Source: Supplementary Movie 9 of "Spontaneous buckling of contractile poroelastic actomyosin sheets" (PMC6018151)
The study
The authors rebuild thin actin-myosin sheets from purified proteins, with no cells, and ask how motor activity affects a sheet's shape and material properties when it is not attached to any surface. The mix holds 5 µM G-actin (rabbit skeletal muscle), 16.7 nM skeletal muscle myosin II in preformed aggregates, 280 nM of the crosslinker fascin, and an ATP-regenerating system. A drop partly fills a sealed, non-stick-coated glass chamber.

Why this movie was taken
It follows one whole sheet at low magnification, so that actin density can be measured across it over time. Actin is labelled with Alexa-Fluor 488 and shown in greyscale; brighter means more actin signal. Single panel, epifluorescence, top view. Drop 1.1 µL, chamber height 140 µm; the initial drop is oval, with short and long radii of 1.2 and 2.1 mm. The printed clock runs from 02:00.388 to 04:55.039 (read as min:s), about 6 s per frame on average. Scale bar 501 µm.

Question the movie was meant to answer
How do the sheet's outline and the distribution of actin across it change, if at all, over time?

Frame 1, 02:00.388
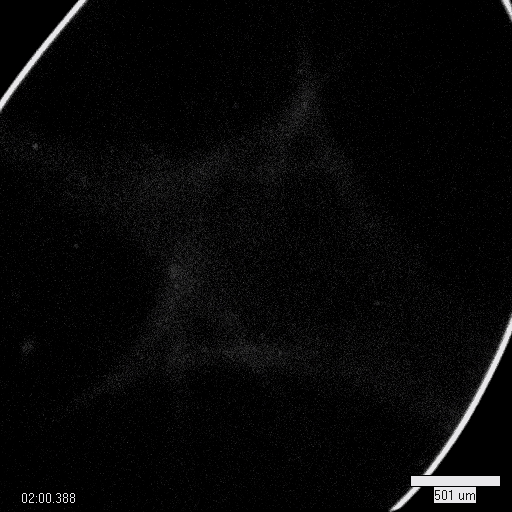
The system is an actomyosin gel built from purified parts, floating in a drop whose outline is the smooth bright curve. Actin polymerises into filaments, fascin bundles them and joins them into a network, and myosin II aggregates bind several filaments at once and slide them using ATP, which the regenerating system replenishes. In other actin/fascin gels, bundles form first and myosin then rearranges them, which can add up to contraction of the whole network (PMC3388086). With no membrane or adhesive surface to hold it, this sheet should be free to change shape under its own stress. The experiment asks where that stress gathers material: evenly, or preferentially at the boundary.

At two minutes actin is very dilute and no sheet margin can be told apart from the drop edge. A faint signal fills the dark areas of the drop too and exceeds that beyond its edge, so the network probably extends across the whole drop. The brighter four-armed star is therefore not necessarily the sheet's outline. It may be denser network left by uneven assembly, actin held on the chamber wall, or a fixed background; one frame cannot separate these. A few bright specks, probably small aggregates, may serve as markers of network motion. Because epifluorescence sums through depth, brighter zones may be thicker as well as more concentrated.

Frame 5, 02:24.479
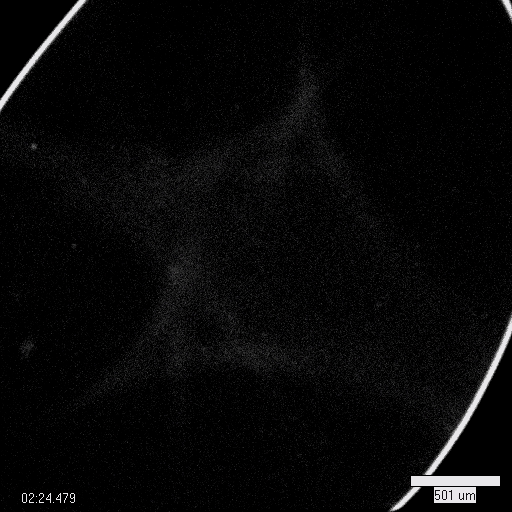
The network has not visibly begun to contract: over these 24 s its embedded specks stay within about 10 µm of where they were, both near the left edge of the drop and deeper inside. Any net shortening is therefore slower than roughly 0.5 µm/s, negligible for a gel more than 2 mm across. No actin margin has clearly separated from the drop edge, and actin has not measurably built up there.

The four-armed star also stays exactly in place, with its oblique band between the left waist and the lower side already present in the first frame. It shows no new bundling, but since it could be fixed to the chamber it says less about the network than the specks do.

Filaments may still be elongating and joining, so motor pulls may not yet be transmitted over long distances. Alternatively myosin already pulls, with its stress balanced by network elasticity, drag, or attachment at the drop edge; actin fluorescence alone cannot separate these.

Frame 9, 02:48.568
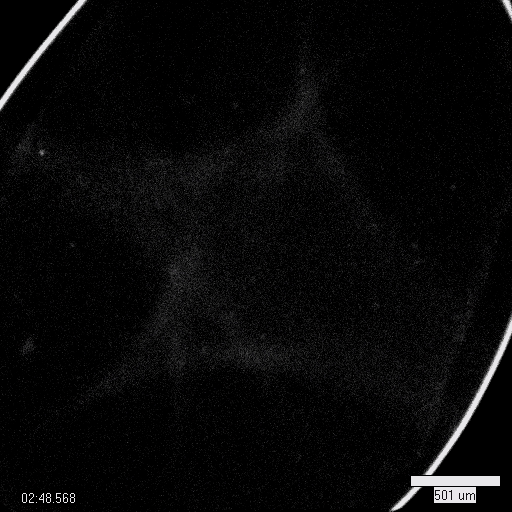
The sheet is now pulling away from the drop edge on both visible flanks, so contraction has begun at the boundary. A thin actin margin has separated from the edge since about 02:36 and now stands roughly 200 µm inside it on the right and nearly as far on the left, advancing at about 8-11 µm/s. A bright speck near the left margin moves about 55 µm, mostly in the last 12 s, whereas specks deeper in the network stay within about 10 µm.

Actin is denser in a narrow strip along the new margin than just behind it. Probably myosin stress was balanced by resistance at the drop edge; once the sheet came free, nothing pulled outward on its edge, which moved inward and gathered network as it went. Fluid can also leave a gel most easily near its boundary, which would favour compaction there. Some of the brightness could be thickening or folding, and motor activity itself may be rising.

The four-armed star stays where it was while the margin moves across its outer arms, so it does not mark the sheet's outline.

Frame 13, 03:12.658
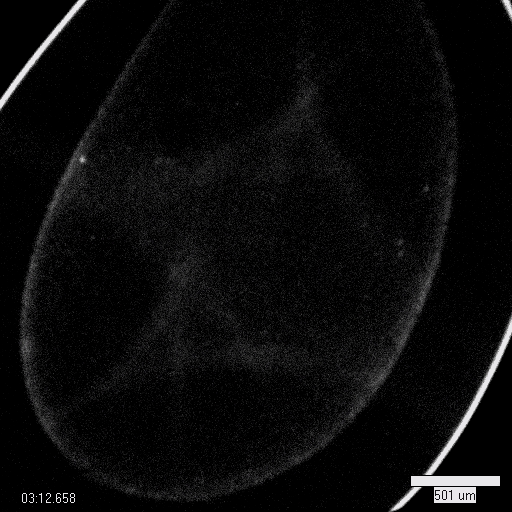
The sheet is contracting from its whole visible margin inward. A smooth, convex actin rim follows the drop's oval, now about 350-500 µm inside its edge, and its advance quickens from about 6 to 14 µm/s. Specks just behind the right margin travel about 150 µm and somewhat deeper ones about 80 µm, against roughly 250 µm for the edge itself. A speck well inside the upper part of the sheet moves hardly more than 10 µm, so the core is still almost at rest.

The rim therefore sweeps up network ahead of it, so actin there grows denser as the interior stays dilute. Myosin stress is probably present throughout but balanced inside by neighbouring network; at the free boundary nothing pulls back, and fluid can escape. Light-activated actomyosin gels likewise begin contracting near their boundary, with the contraction spreading inward later (PMC5067607). Thickening could add to the signal.

The four-armed star does not move, and parts of its left and right arms remain outside the sheet after the margin has passed. It is therefore not part of the moving network: it is probably actin held on the chamber wall or a fixed background.

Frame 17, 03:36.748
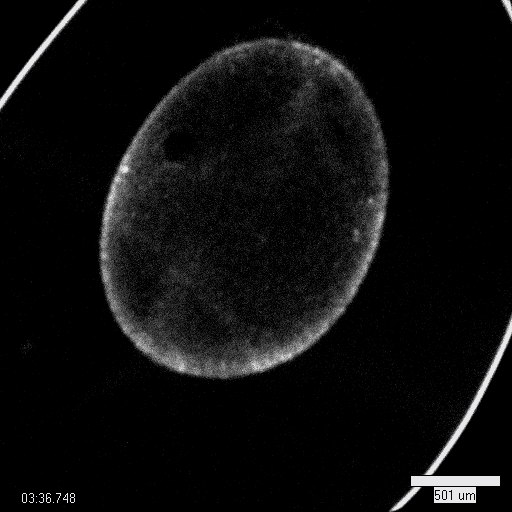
The sheet is contracting faster, its closed outline is now fully in view, and shortening is reaching deeper than the edge. The flanks advance at about 13-19 µm/s and the ends at about 27-32 µm/s, with little change in speed across the interval, so the sheet becomes rounder than the drop.

Specks near the right margin move about 250 µm while the edge moves about 370 µm, so myosin is compacting the network between them. A speck well inside the upper part, still at rest until about 03:18, has since moved about 130 µm inward and now travels at nearly 10 µm/s. Contraction is therefore spreading inward from the boundary, with speed still falling steeply toward the centre.

A round, actin-poor spot about 170-200 µm wide also moves about 110 µm with the network and stands out as surrounding actin densifies, perhaps a void. Outside the margin only faint, motionless remnants of the star and one patch remain, so the network holds together and leaves little behind. Fine dense patches and radial streaks run along the rim, perhaps early wrinkling or uneven bundling; a top view cannot separate these.

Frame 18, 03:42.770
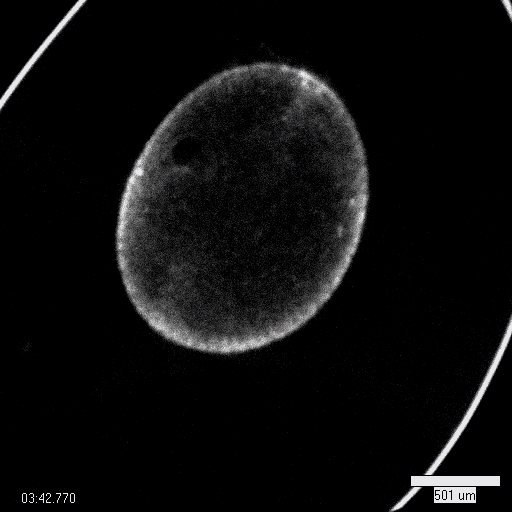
The sheet is still contracting rapidly, and connected network now shortens well inside its edge. In 6 s the margin advances about 15-19 µm/s at the flanks and 23 µm/s at the top and bottom, costing the sheet roughly a quarter of its projected area.

The actin-poor spot moves about 50 µm toward the centre and narrows slightly. It, the left-margin speck and the right-hand specks each lose about 12-14% of their distance from the centre, close to the shrinkage of the outline. The strip outside the right-hand specks changes little, so rim and adjoining network now travel largely together. Myosin stress is therefore probably shortening connected network throughout, with speed rising with distance from the centre, while fluid escapes.

The rim stays densest, apparently a legacy of earlier edge-first compaction. Its fine dense patches and streaks are still present and move in with the margin, crowding closer as the circumference shrinks, so they belong to the network rather than to the noise. They could be small wrinkles or bundles.

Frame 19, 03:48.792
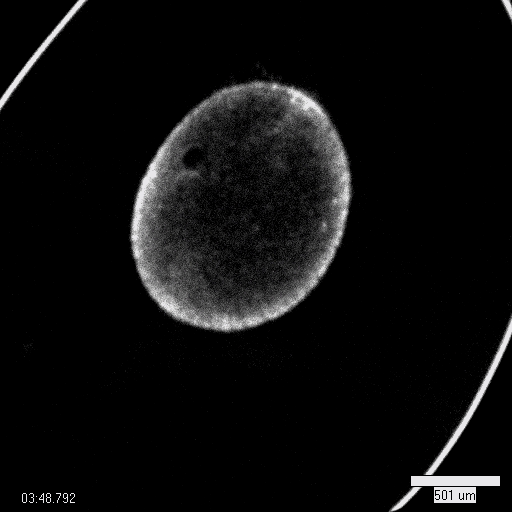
The sheet loses about another quarter of its area in 6 s, so contraction continues through its whole depth. Its margin slows to about 14-16 µm/s at the flanks and 17-21 µm/s at the ends, yet width and length each fall about 13-14%, much as before. The slower edge therefore mainly reflects a smaller sheet with less network to shorten, not clearly weakening myosin. Shape is nearly preserved, and the right-hand speck and actin-poor spot also move toward the centre by roughly this fraction.

With almost no actin left outside, the same network is packed into less area. Actin signal rises along the left flank and in the upper right, and the dense zone grades further inward, but the core remains dilute. Compaction is thus still uneven, and thickening may contribute.

The actin-poor spot narrows from about 150 to 110 µm, proportionally more than the sheet, and has a sharper border. Surrounding network is probably closing around a fluid-filled void, though blur limits that comparison.

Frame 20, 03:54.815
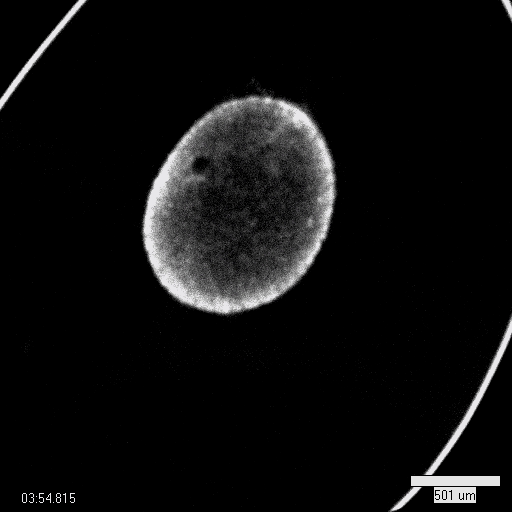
The sheet's interior is now shortening more than its rim, so contraction has shifted inward from its edge-first start. Length and width each fall another 12-13% in 6 s, costing nearly a quarter of the area with little change in shape, while the margin slows to about 11-16 µm/s. The distance from the actin-poor spot to the right-hand speck falls about 16%, yet the roughly 110 µm strip between that speck and the margin hardly changes.

The rim was compacted first, so it probably resists further radial squeezing, while dilute network inside still yields to myosin as fluid escapes. The core accordingly gains actin signal and density becomes less uneven, though the core remains least dense. The rim also brightens, as expected if its circumference shortens without radial narrowing; thickening may add to both.

The actin-poor spot narrows to about 95 µm, close to the surrounding shrinkage, which weakens my suggestion that it closes disproportionately.

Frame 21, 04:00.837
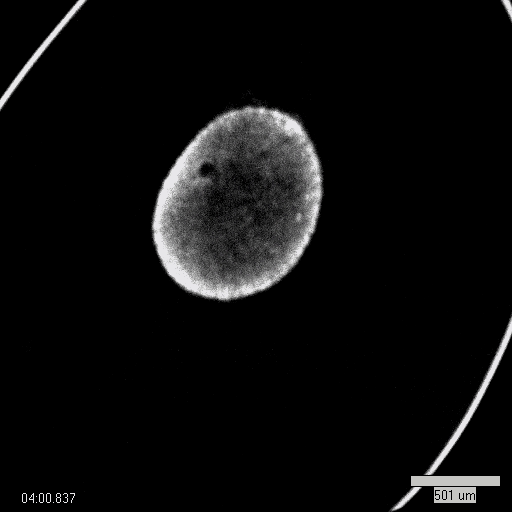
The sheet keeps contracting at nearly the same fractional rate, with its interior still shortening more than its compacted periphery. Length and width fall another 12% in 6 s, costing about a fifth of the area, while the margin slows to roughly 9-13 µm/s, again mostly because less network remains to shorten. The distance from the actin-poor spot to the right-hand speck falls about 15%, but the strips between each marker and its nearest margin change little. This repeats on the left what was seen on the right, so the outer network probably resists radial squeezing while being carried inward by myosin-driven shortening behind it.

The dense rim broadens inward along the left flank. The core also gains actin signal, by about a quarter even though the display has been dimmed to fit the brightening rim, so its true rise is larger. Proportionally the core gains more than the rim, and density across the sheet becomes less uneven while the rim stays densest. A dense patch now forms a slight shoulder at the upper right, perhaps because stiffer network there shortens less.

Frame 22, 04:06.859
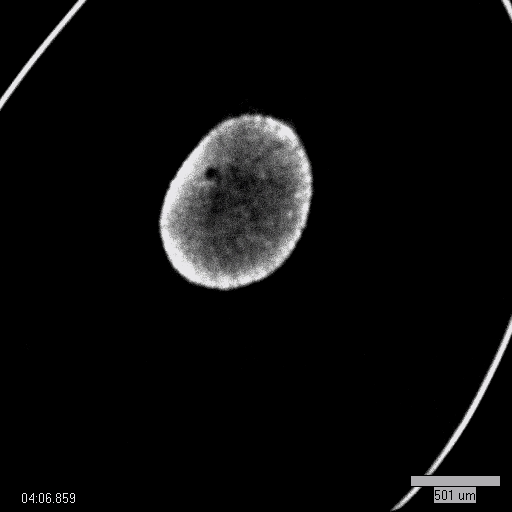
The sheet's contraction is now slowing in proportion as well as in speed. Length and width fall about 10% in 6 s, against 13-14% at 03:49, and the margin advances at only about 7-9 µm/s, so less remaining network no longer explains all the slowing. Denser actin probably resists compression more and lets fluid escape less easily; in other actomyosin gels, contraction ends when packing or gel elasticity becomes too great for the motors (PMC5067607). ATP exhaustion is less likely with the regenerating system.

The interior still yields most. The actin-poor spot and right-hand speck draw about 14-17% closer, while the strips outside them narrow less. The core gains actin signal faster than the rim, by about 40% on a display that is itself being dimmed, but stays less dense than the rim.

The upper-left flank, beside the actin-poor spot, flattens from convex to nearly straight as its dense rim broadens. Uneven pull or stiffness there probably distorts the outline, so shape is no longer strictly preserved. This could also be early out-of-plane bending, which a top view cannot confirm.

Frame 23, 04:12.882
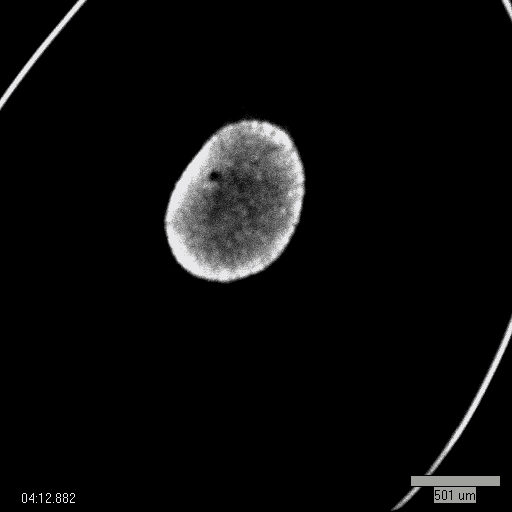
The sheet keeps contracting while its proportional slowing continues: length and width fall only about 8-9% in 6 s, and the margin advances at roughly 5-7 µm/s. This fits denser network increasingly resisting myosin-driven compaction and fluid loss, although falling motor activity could look similar.

The interior still takes most of the shortening. The actin-poor spot and the now fainter right-hand speck draw about 14% closer, while the strips outside them narrow much less. The core gains actin signal by at least a third, more than the rim in proportion, as expected if dilute network is being packed into less area; it remains less dense than the rim. The spot shrinks slightly and stays dark, so the probable void has not filled with network.

The flanks stay unequal: the upper-left one remains flattened with a broadening dense rim, supporting a lasting mechanical asymmetry there. Along the upper and right rim, dense patches separated by dimmer gaps keep their places relative to one another and crowd closer as the circumference shortens. They are probably small wrinkles or bundles set earlier rather than newly formed. The brightest rim is near display saturation, so further densification there may be hidden.

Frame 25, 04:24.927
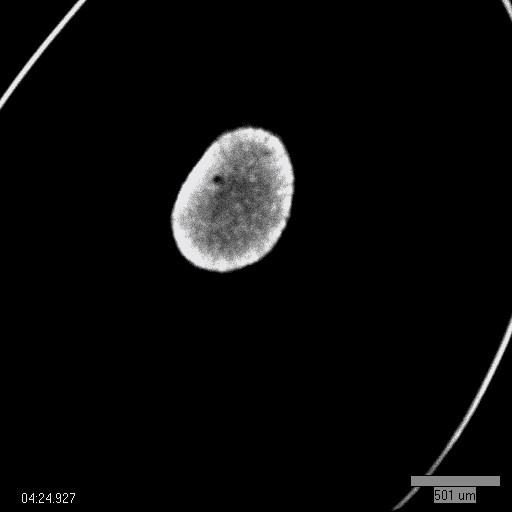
The sheet is still compacting itself, but ever more slowly. Its length and width fall about 6-7% in the first 6 s and only 4-6% in the next, and the margin averages roughly 3-5 µm/s. About a fifth of the area is lost over the 12 s. This is the expected course if myosin stress is increasingly opposed by denser network and slower fluid escape, though fading motor activity remains possible.

The interior still yields most. The actin-poor spot draws about 15% nearer to the right margin, while the roughly 160-175 µm of dense network between it and the upper-left margin narrows by less than a tenth. Core actin signal rises by about half, much more than the rim's in proportion, so the density gradient is flattening without disappearing. The spot shrinks a little without filling, so the probable void persists.

The straightened upper-left flank remains, leaving an egg-shaped outline. The upper rim's patches look more continuous, but the rim there is at display saturation, which hides gaps. Where it is not, the same fine pattern persists and short dim clefts still cross the right rim, perhaps small folds or bundle boundaries.

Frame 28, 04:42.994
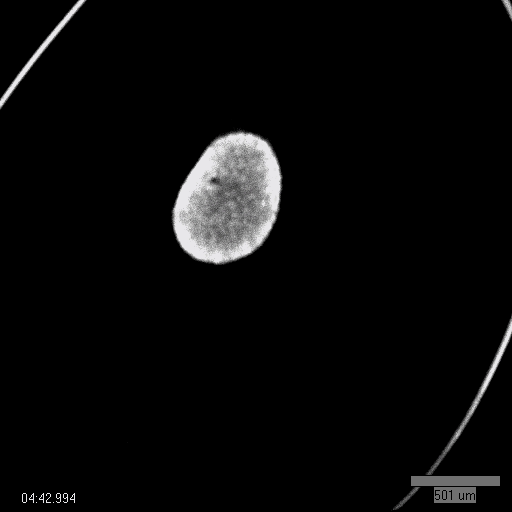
The sheet's contraction is approaching a plateau: length and width fall about 4-5% in the first 6 s, then about 3% in each of the next two intervals. About a fifth of the area is lost over 18 s, much as in the preceding 12 s. Continued densification shows that myosin still exceeds resistance, but the margin is nearing balance; fading motor activity could look similar.

The interior still shortens most. The actin-poor spot comes about 12% closer to the right margin, while the dense strip on its other side narrows only slightly. The right margin moves inward about 70 µm and the left less than 10 µm, so the whole sheet probably also drifts slightly as it shrinks.

The core gains actin signal but remains below the rim. The spot becomes smaller and less dark as dense network reaches it, so the probable void may now be closing, although blur could contribute. The right rim's clefts fade, perhaps closed by compaction or hidden by saturation. The straight upper-left flank persists.

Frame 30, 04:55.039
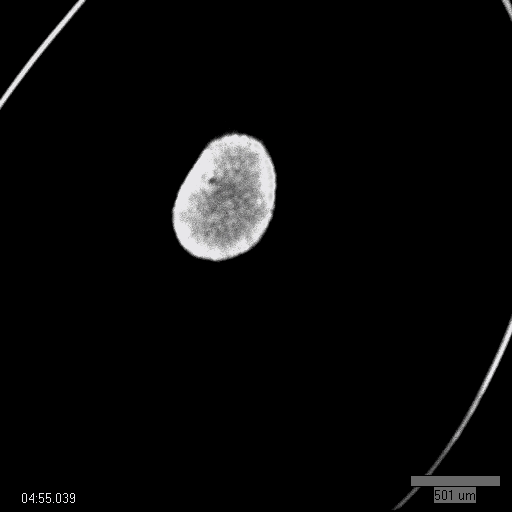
The sheet is close to a plateau but has not stopped: its length and width fall only about 4-5% over 12 s, costing roughly 8% of the area. It is now about 590 by 725 µm. Compaction has probably brought resistance in the dense actin network close to the myosin stress, though weaker motor activity remains possible.

The interior no longer shortens clearly more than the whole sheet: the actin-poor spot comes only about 3-5% closer to the right margin. The right margin moves in about 30 µm while the left stays put, supporting a slight drift. The spot shrinks and fades further, consistent with a closing void.

Actin remains densest at the rim, but the core is still gaining signal, by more than a tenth even on a display dimmed to fit the brightest actin. The core has thus kept catching up with the rim without reaching it, and early edge-first compaction leaves a lasting, flatter gradient. Faint dim patches along the right rim may be small folds, so its earlier clefts may not have fully closed. The straight upper-left flank also persists, suggesting the network retains its uneven contraction history.

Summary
Myosin II aggregates pull on actin filaments that fascin bundles and connects, and probably squeeze fluid from the gel as it shortens. From 02:00 to 02:24 the dilute network filling the drop did not move measurably. By about 02:36-02:48 its margin was leaving the drop edge on both visible flanks, and at 03:12 a thin dense rim was advancing at about 14 µm/s while a speck well inside the sheet was still at rest. That speck began moving after 03:18, so contraction spread inward from the boundary. The margin moved fastest from about 03:18 to 03:43, at roughly 13-19 µm/s on the flanks and up to about 30 µm/s at the ends; around 03:43-03:49 the sheet lost a quarter of its area every 6 s. From about 03:55 the interior shortened more than the already compacted rim. Proportional shortening fell from 13-14% per 6 s to about 2% by 04:55, when the sheet measured roughly 590 by 725 µm and was nearly at a plateau. Rising resistance of denser network probably slowed it, though fading motor activity is not excluded. Neither stress nor fluid flow was measured here; the study describes tracer beads moving outward as companion gels contract.

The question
The outline shrinks inward on all sides as a closed, smooth oval, becoming rounder than the drop and later egg-shaped. Actin becomes denser first and most at the margin: a thin rim at 03:12, a bright rim around a dilute core at 03:54, and a broad dense border around a much denser core at 04:55. The core rises later but proportionally more, so the gradient flattens without vanishing. The movie answers this clearly for the outline and for the rim-to-core order, but only partly for density values. The brightest actin saturates, the dimming scale bar shows that late frames were rescaled so brightness understates late density, and epifluorescence cannot separate thickness from concentration or show bending.

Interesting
First, the sheet is rounder at 03:54 (height-to-width about 1.14) and then elongates (1.16 at 04:12, 1.23 at 04:55), as its upper-left flank straightens. Fine dense patches along the rim also persist and crowd together as the circumference shrinks. The study describes this sheet as buckling, and in its confocal side view a companion sheet arches out of plane, so wrinkling of the compacted rim is a likely cause. This top view cannot show it; side-view confocal imaging of the same drop would test whether the patches and the straight flank are bends.

Second, an actin-poor spot travels with the network and shrinks without fully filling, while dense network persists beside it. It may be a fluid-filled void that locally alters stress; I am moderately sure it is a void. Confocal sections with tracer beads could test this, and laser-made holes could test its effect on shape.

Third, a four-armed star seen from the start never moves, and its arms remain visible outside the sheet after the margin has passed. It is therefore not part of the contracting network, but probably actin held on the chamber wall or a fixed background. A dense patch forms at the upper right where the margin crosses one arm and then travels with the sheet, so some material may have been picked up; that is a guess. Confocal sections at the wall, or images of the chamber without actin, would separate these.

